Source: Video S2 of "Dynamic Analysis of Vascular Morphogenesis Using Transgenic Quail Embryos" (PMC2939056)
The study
The authors made transgenic quail, Tg(tie1:H2B-eYFP), whose endothelial cells (the cells that line blood vessels) carry a fluorescent nuclear label, and filmed living embryos in culture to follow these cells while the first vessels form.

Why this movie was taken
It is part of the basic time-lapse description of the line, with a second endothelial marker added. Green is H2B-eYFP in endothelial nuclei; it marks DNA, so it also shows divisions. Red is QH1 antibody coupled to Alexa 647, injected at stage 7-8, which labels the endothelial cell surface. No other treatment is described. One composite panel: a wide-field 10x mosaic (2 x 5 fields, apparently 9 focal planes), so tile seams are visible. The embryo lies dorsal side down on the culture gel and is viewed from its ventral side. One frame about every 13 min; the printed clock runs from 0.00 to 8.28 h, ending around 15 somites (stage 11). A scale bar is drawn but its length is not given.

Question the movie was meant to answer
Where are the labelled endothelial cells, and how do their positions, movements, divisions and arrangement change over these hours?

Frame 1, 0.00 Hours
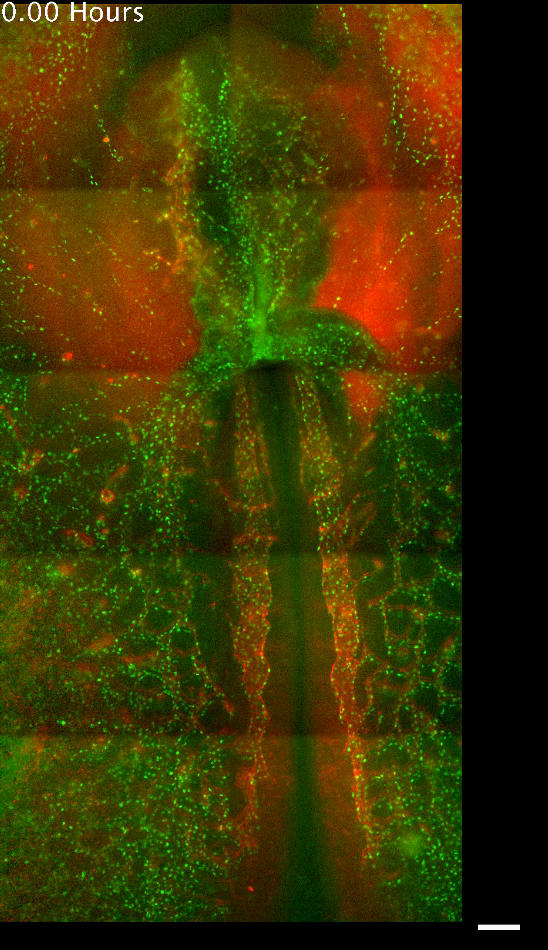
Endothelial cells are assembling the first circulation of this quail embryo, seen from its ventral side with the head at the top. At this age angioblasts from the mesoderm gather into cords and networks (vasculogenesis), which then open into tubes, fuse and remodel. H2B-eYFP marks the endothelial nuclei and should show their movements and divisions. QH1 outlines endothelial surfaces, though it can also mark blood-forming cells. The movie asks how these cells rearrange as the vessels take shape.

The main axial vessels are already laid out. The paired dorsal aortae run either side of the midline behind the anterior intestinal portal, as nucleus-rich, QH1-positive bands that narrow and become less continuous toward the tail, consistent with head-to-tail maturation. Lateral to them, endothelial cells line a polygonal plexus around avascular islands, and a few strands approach the aortae. Nuclei are denser still farther out, toward the yolk sac. At the portal, crowded nuclei probably include endocardial cells and those of the inflow veins. Head endothelium is more scattered, with short chains of nuclei crossing the tissue beside it. The broad QH1-channel haze there is probably background, as few nuclei accompany it.

Counting back from 15 somites, the embryo probably has about 9 or 10. Flow cannot be judged from one frame.

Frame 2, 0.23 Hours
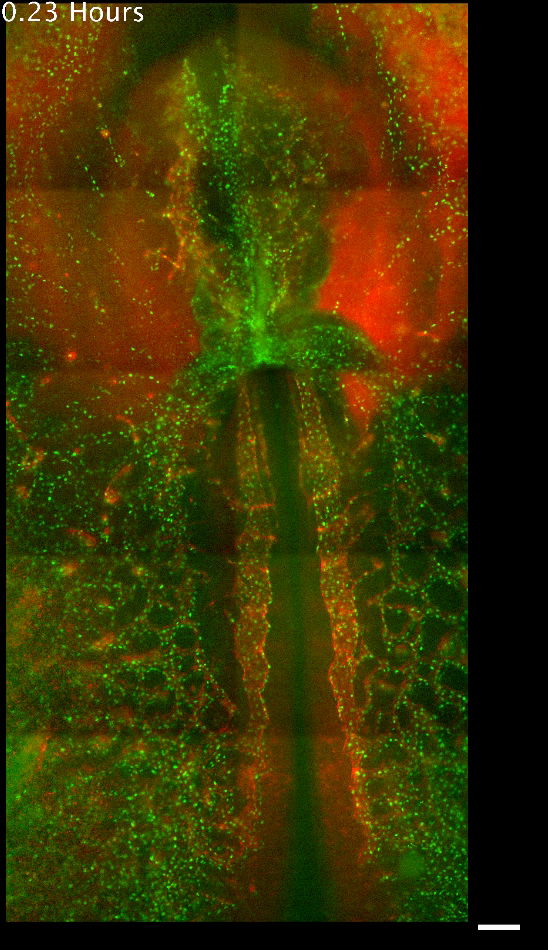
The endothelial network holds its arrangement over these 14 minutes, with no clear vessel fusion, new connection or wave of division. Both dorsal aortae keep the same scalloped edges and taper toward the tail, and the lateral plexus still surrounds recognisable avascular islands. The chains of nuclei beside the head and the crowded nuclei flanking the portal also persist, so most of these cells have probably kept their neighbours.

This suggests that remodelling takes longer than one frame interval: endothelial cells must crawl, exchange contacts and change shape before a cord visibly shifts. Small movements of individual cells could still be occurring, but at this magnification they are hard to separate from tissue drift and refocusing. Beside the head, QH1-positive endothelium shows a sharper branching strand, but part of it was already visible, so a change in focal depth is likelier than a new sprout.

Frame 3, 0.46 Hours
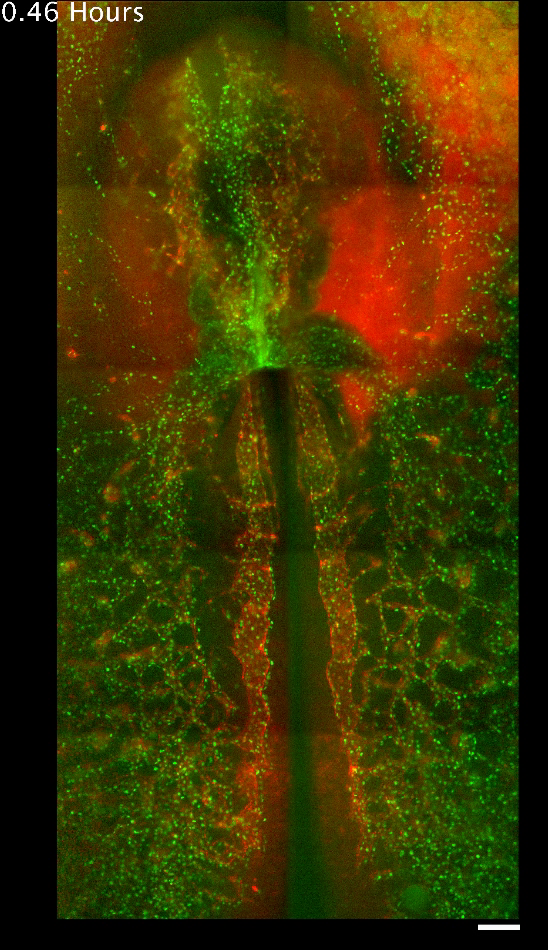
The foregut has begun to close: the anterior intestinal portal has descended in both frames since the start, by about a quarter of the scale bar relative to the aortic landmarks behind it. The shift is small but goes the same way each time, as expected while the endoderm folds in. The endothelial network itself still holds its pattern, and no new vessel connection or division can be identified with confidence. Both aortae keep their scalloped margins and tailward taper, and plexus cells enclose the same avascular islands. Beside the head, the oblique chain of nuclei and the short QH1-positive strand near the portal also persist. Most cells are probably held by contacts with neighbours and matrix, while any crawling is too small to resolve here.

The recorded field has shifted sideways, so the extra endothelial cells along one flank were brought into view rather than newly formed. They show that the scattered head-level cells continue outward into a more populated lateral region, probably extraembryonic plexus. The branching strand beside the head has blurred again, supporting the earlier focal-depth explanation; the softer nuclei flanking the portal probably reflect focus too, not loss of cells.

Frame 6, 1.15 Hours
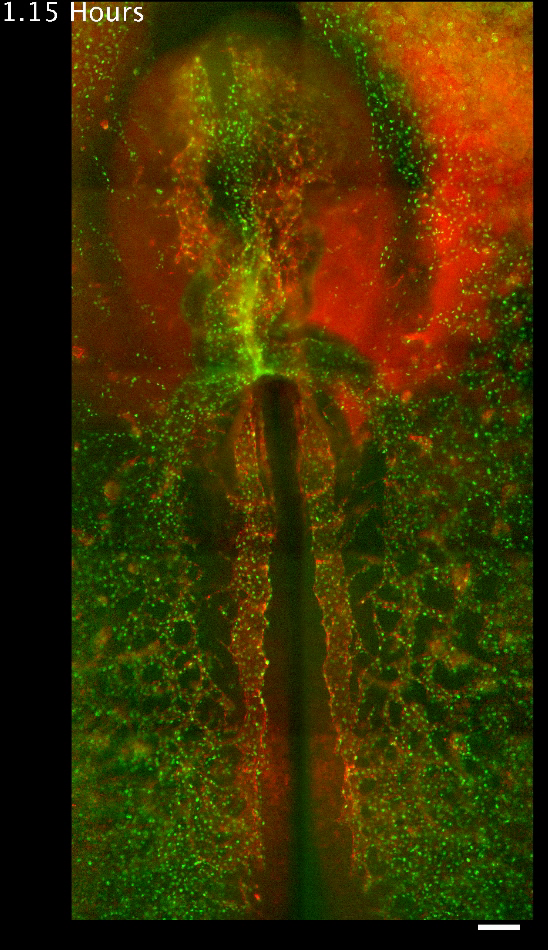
The anterior intestinal portal keeps descending a little in each frame and now lies about half a scale bar tailward of its starting position relative to aortic landmarks. This fits the endoderm folding in as the foregut floor lengthens. The nucleus-rich streak just ahead of it, probably endocardium, moves with it and looks broader, so these cells are probably being carried by the folding tissue as well as moving actively.

On one side of the head, a QH1-positive endothelial mesh with small avascular gaps steadily sharpens. Some of it was faint before, so tissue moving into focus could explain this as well as new connections. Farther out, endothelial nuclei become denser in a strip that extends tailward along the head's edge. Migration, tissue folding or both could produce this, but no divisions are resolvable.

In the mid-trunk the aortae and the main plexus islands keep their arrangement. Nearer the tail the aortae's inner edges lie about a tenth closer together, a first hint that the slender ends of these vessels are moving in or widening. The clearest change is still around the head and foregut.

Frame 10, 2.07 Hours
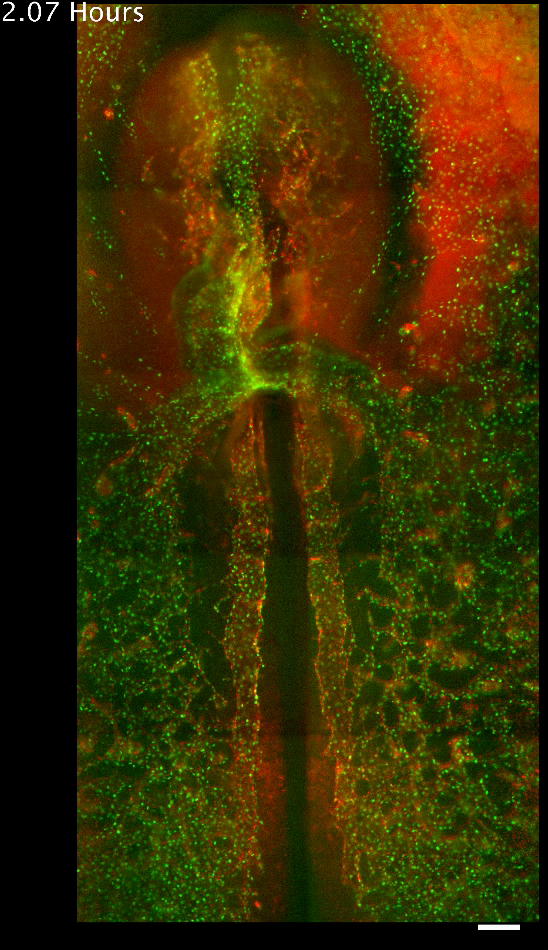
The heart tube is now bending toward the embryo's right, the expected side, which lies on the viewer's left in this ventral view. The nucleus-rich streak ahead of the portal, probably endocardium, curves gradually as the outlined bulge beside it enlarges, while a gap opens on the opposite side. In chick hearts, early looping combines ventral bending, attributed to myocardial growth, with rightward rotation (PMC4129494). The endocardial cells are therefore probably carried along largely with the wall; no contraction can be judged at this interval.

The portal continues tailward, and endothelial nuclei along its inflow arms form a clearer band toward the yolk sac, probably the future vitelline veins.

Along the head's edge, the strip of nuclei reaches farther tailward, with its inner cells lined up in a chain; migration and folding both remain possible. The fading QH1 haze there leaves the nuclei in place, so it does not indicate endothelial loss.

The trunk aortae change slowly. Their inner edges approach the midline a little along most of the trunk, and on the embryo's right a patchy strand becomes a more continuous inner border toward the tail, consistent with cells consolidating head to tail; focus may contribute.

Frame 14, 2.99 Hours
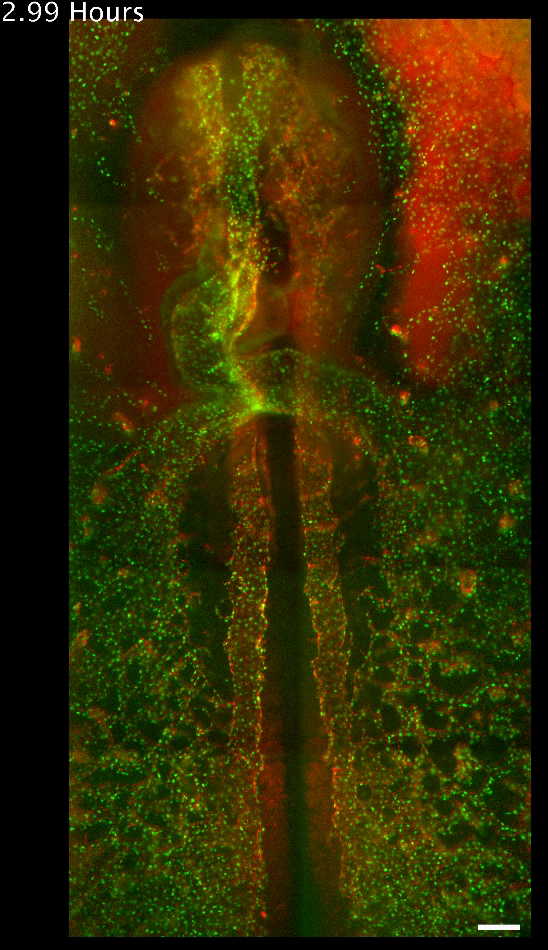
The heart's inflow end is lengthening as the foregut closes. The portal keeps moving tailward relative to the aortae and the QH1-bright plexus spots beside them, by nearly half a scale bar in this hour. Just ahead of it, a thin-edged, nucleus-lined pouch on the embryo's left has enlarged, so the inflow arms meet the heart through a broader junction. In chick, the paired omphalomesenteric veins gradually fuse and lengthen the tube (PMC4129494). Here, endocardial cells are probably carried along by the folding tissue while also spreading; fusion of their lumens cannot be seen. The advancing portal covers the head ends of the aortae, so their dimming there is not vessel loss.

The heart's rightward bulge is rounder and the gap opposite is clearer, continuing the looping.

At the head's edge, nuclei still form a chain, and nearby QH1-positive fragments nearly span the sparse strip, perhaps a link forming or just a focus change.

The trunk network is remodelling slowly. The aortae widen in mid-trunk and their inner borders run more continuously to the tail. Lateral to them, the plexus islands nearest the portal on the embryo's right shrink as nuclei fill the spaces, although focus contributes. Divisions remain unresolvable.

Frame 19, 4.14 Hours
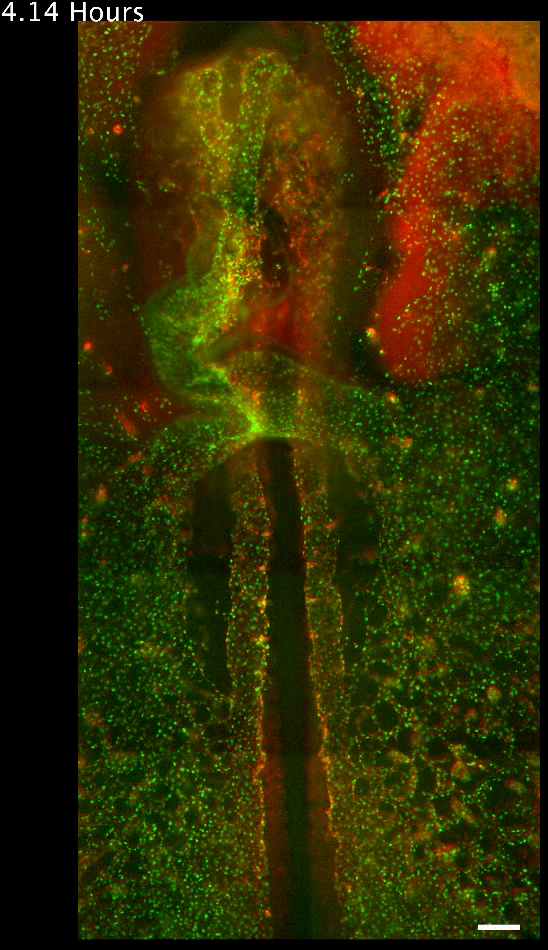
The heart's ventricular loop is bending more sharply. Its bulge moves steadily farther to the embryo's right, while the inflow junction kinks more tightly beside the midline. Nuclei, probably endocardial, now spread across much of the bulge; the lining probably broadens as the myocardial wall bends and rotates. The portal continues tailward as the pouch ahead of it lengthens, so foregut closure and looping are proceeding together.

On the embryo's left, endothelium beside the head moves gradually toward the midline and headward. The nuclear chain, the bright QH1-positive cluster and the edge of the hazy region shift together, narrowing the clear strip, which favours tissue folding or convergence over individual migration. The QH1 fragments noted as a possible link have not become a continuous strand.

The aortae lose their scalloped outline and widen where they were thin. Their inner edges advance while their outer edges hold, so the strip between them narrows by roughly a tenth. Short, spaced QH1-positive spots stand out along those edges, possibly early intersomitic branches, and faint somite blocks show between the aortae nearer the tail. On the embryo's left, plexus islands nearest the portal are closing. Divisions remain unresolvable.

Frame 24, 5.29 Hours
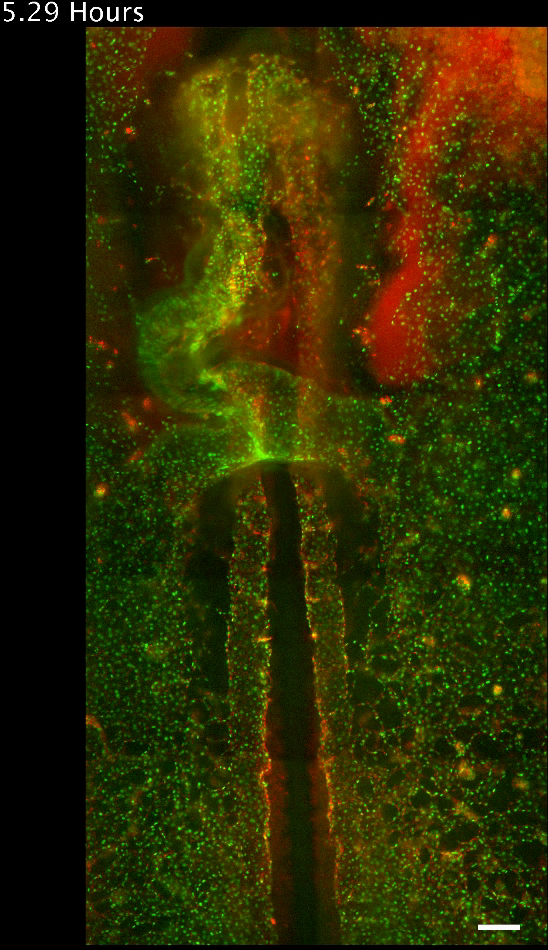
The heart and its inflow tract keep reshaping together. The ventricular bulge moves gradually farther toward the embryo's right, while the portal descends past aortic landmarks, now at its fastest so far, and the nucleus-lined pouch ahead of it lengthens. The inflow junction forms a tighter apex near the midline. Ventral folding probably brings the two inflow arms together as myocardial bending carries the endocardium sideways; lumen fusion and flow remain unseen.

On the embryo's left, the endothelium beside the head keeps shifting slightly toward the midline and more clearly headward, supporting folding or convergence. Locally, the compact QH1-positive cluster at that edge spreads into several pieces, and fragments nearby lengthen or appear. These cells may be extending or loosening their contacts, but they form no continuous vessel.

The trunk plexus is changing from head to tail. Nuclei now form a nearly even field beside the head end of the trunk, and on the embryo's left the islands of the mid-trunk shrink too, leaving clear polygons mainly nearer the tail. Widening vessels or cells filling the gaps could do this. The strip between the aortae narrows by about a tenth again toward the tail, where somite blocks show more distinctly. Several QH1-positive spots persist along the aortae's inner edges, making early intersomitic branches more plausible. Divisions remain unresolvable.

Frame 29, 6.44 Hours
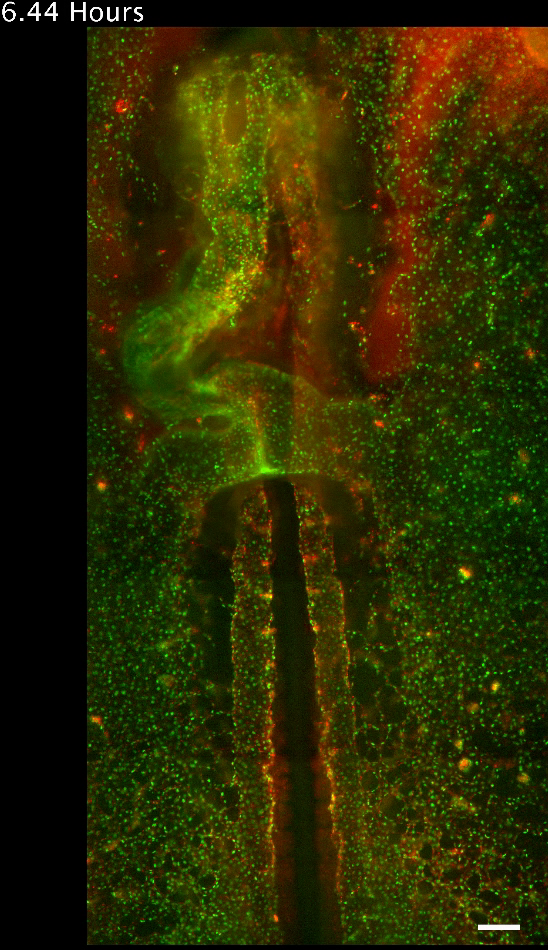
The heart continues looping as its inflow end lengthens. The ventricular bulge moves gradually farther to the embryo's right, and the portal again descends past the aortic landmarks. Behind the bulge, a rounded gap now separates it from the right inflow arm, probably because bending and foregut closure draw the tissues apart; a lumen or flow cannot be inferred.

On the embryo's left, endothelial nuclei beside the head move headward and medially and now sit over more of the smooth QH1 haze, closer to its inner edge, while that edge hardly moves. This favours cells spreading over or along the tissue here, in addition to the earlier shared folding. The haze dims without nuclear loss, consistent with unbound antibody. In the sparse strip, one QH1-positive fragment stretches into a thin line and then fades, so it is more likely a motile cell or a focus change than a lasting link.

The aortae's inner edges draw slightly closer, and on the embryo's right the smooth outer wall, with its avascular cleft, reaches farther tailward as the aorta becomes distinct from the plexus. QH1-positive spots along the inner edges are more regularly spaced, strengthening the intersomitic-branch reading. The plexus otherwise keeps its layout, with no resolvable divisions.

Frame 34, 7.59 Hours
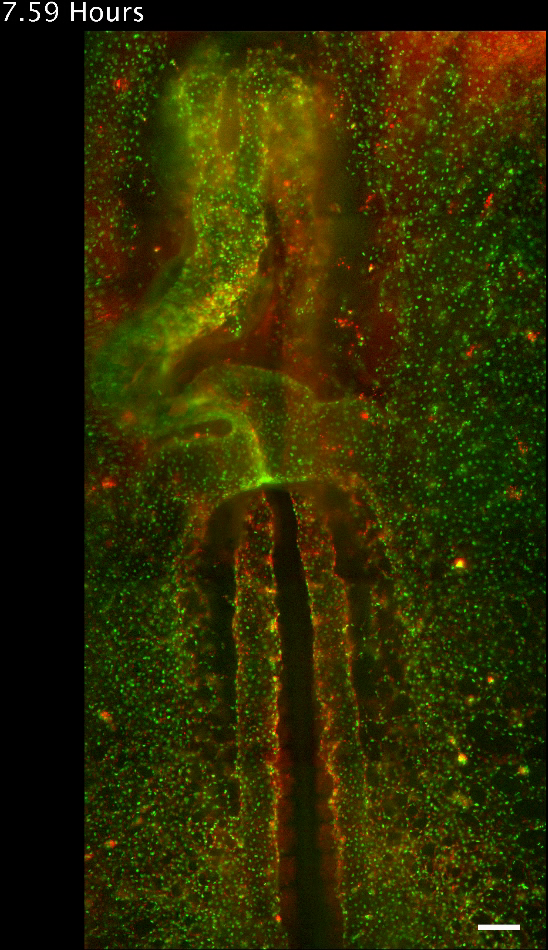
The heart keeps looping while the foregut closes behind it. The ventricular bulge moves steadily farther to the embryo's right, looks more drawn out and reaches the border of the recorded field, and the gap between it and the right inflow arm lengthens into a slit. The portal still descends, but at little more than half its earlier pace. The nucleus-dense, QH1-positive lining upstream of the bend, probably outflow endocardium, keeps its continuity as it tilts, so these cells are probably being carried by the bending wall rather than rearranging.

On the embryo's left beside the head, endothelial nuclei now occupy much of the former smooth QH1 haze as it fades. This is consistent with continued cell spreading, though fading may also unmask nuclei. The QH1-positive cluster loosens into a short row of pieces, still not a vessel.

In the trunk, the plexus border just behind the portal moves inward on both sides and QH1 outlines it more clearly, probably as the body folds in or cells consolidate. The aortae's inner edges also keep approaching, by about a tenth, and the embryo's-right outer wall extends farther tailward. The spots along the inner edges weaken, so their identity as intersomitic branches stays tentative, although somite blocks lie in clear series between the aortae nearer the tail. Divisions remain unresolvable.

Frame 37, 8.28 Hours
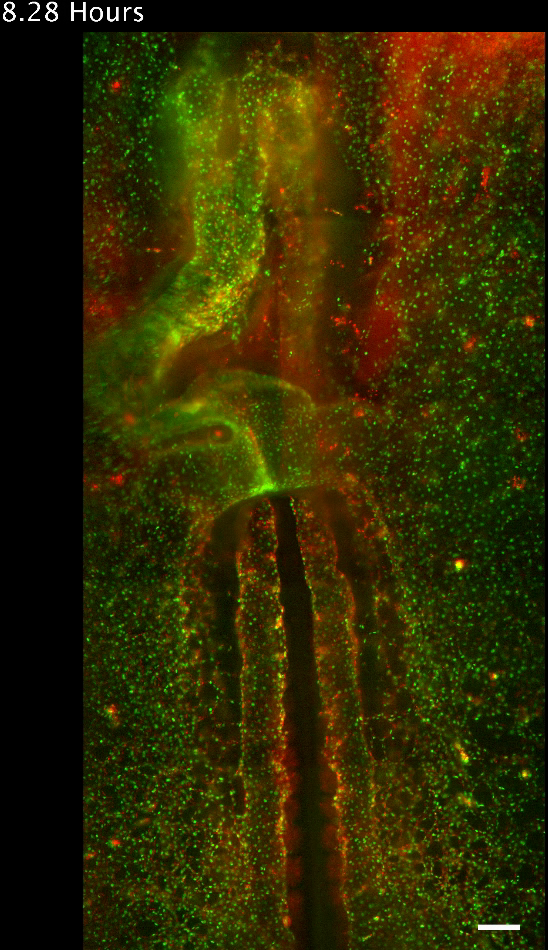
The heart keeps looping and the foregut keeps closing; the portal descends at about the same slowed pace as before. The outer part of the ventricular bulge now runs to the border of the recorded field and blurs, so its farthest movement to the embryo's right cannot be followed; curvature out of focus or beating could cause the blur. The slit behind it stays open and narrow. The endocardial lining remains continuous through the bend, again favouring carriage by the wall.

On the embryo's left beside the head, endothelial nuclei hold an arc above a nucleus-poor patch, so that patch is still not filled, although the surrounding nuclei go on drifting headward. A small group of cells in the sparse strip becomes a short, drawn-out QH1-positive streak with nuclei, probably elongating or migrating; it joins no vessel. The QH1 haze brightens on both flanks without matching nuclear gain, so its earlier fading may have reflected focus or signal level rather than steady loss of antibody.

The aortae's inner edges draw still closer, leaving a strip about half as wide as in the first hour, and clear avascular clefts separate the vessels from the plexus, whose border near the portal keeps moving inward. No division can be resolved, so the relative contributions of proliferation and movement remain open.

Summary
Endothelial cells assemble the first vessels by vasculogenesis while folding tissues carry many of them. At 0.00 h, scalloped paired aortae thin and fade tailward, and a lateral plexus surrounds avascular islands. Adjacent frames look stable, but the trunk remodels slowly throughout. The aortae become continuous farther tailward by 2.99 h, then smoother, and roughly double in width where they were thin in mid-trunk. The strip between their inner edges narrows to about half between 0.46 and 8.28 h. Plexus islands close first beside the portal, then farther tailward, until a nearly even nuclear field remains by 5.29–6.44 h, with some islands left toward the tail.

The portal moves tailward from the start, about 3.5 scale bars in all, fastest between 2 and 5.3 h and at little more than half that pace after 6.44 h, as the foregut closes and the heart's inflow end lengthens. The heart bends toward the embryo's right from about 2 h, is strongly looped by 6.44 h and reaches the edge of the field by 7.59 h. Its lining stays continuous, so the bending wall probably carries the endocardium. Meanwhile, endothelial nuclei populate sparse areas beside the head. Lumens and flow cannot be judged.

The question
The movie answers this partly. It shows positions well: H2B-eYFP nuclei and QH1 mark the aortae, plexus, probable endocardium and inflow arms (0.00 h). It also shows changing arrangement: aortic extension, widening and smoothing, island closure (0.46 to 8.28 h) and the looping heart lining (1.15–8.28 h). Movement is clear for groups of cells: nuclei beside the head on the embryo's left drift headward and medially, partly faster than the head itself (2.99–8.28 h). Individual migration is only suggested, because folding, field shifts and focus also move or reveal nuclei, and in this line labelled cells also circulate once flow begins (PMC3667859). Divisions are not answered: nuclei span only a few pixels at 13-minute intervals, so a dividing cell cannot be told from close neighbours, and added nuclei cannot be assigned to proliferation or migration.

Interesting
1. The aortae approach the midline (0.46 to 8.28 h), perhaps preparing for the fusion known in mouse and quail (PMC8863375). I am fairly sure of the approach. Their outer edges nearly hold while their inner edges advance, and the space between somite rows does not narrow, so widening of the vessels fits better than shrinkage of the midline tissue. Whether medial migration, lumen growth or division supplies the added wall is open. Tracking endothelial nuclei in optical sections against labelled somites, with injected dye, would separate these.

2. Plexus islands close head to tail (about 2 to 6.44 h). Endothelial tubes may be widening and merging, or cells may be filling gaps. I am moderately sure, as focus contributes. Confocal sections with injected dye, with and without blocked heartbeat, would test lumen growth and any role of flow.

3. Endothelium populates nucleus-poor regions beside the head (0.46 to 8.28 h), perhaps as mesoderm invades the proamnion. Arrival is likely; active migration is uncertain. Photoconverting border endothelium and co-labelling mesoderm would distinguish migration, folding and local differentiation.

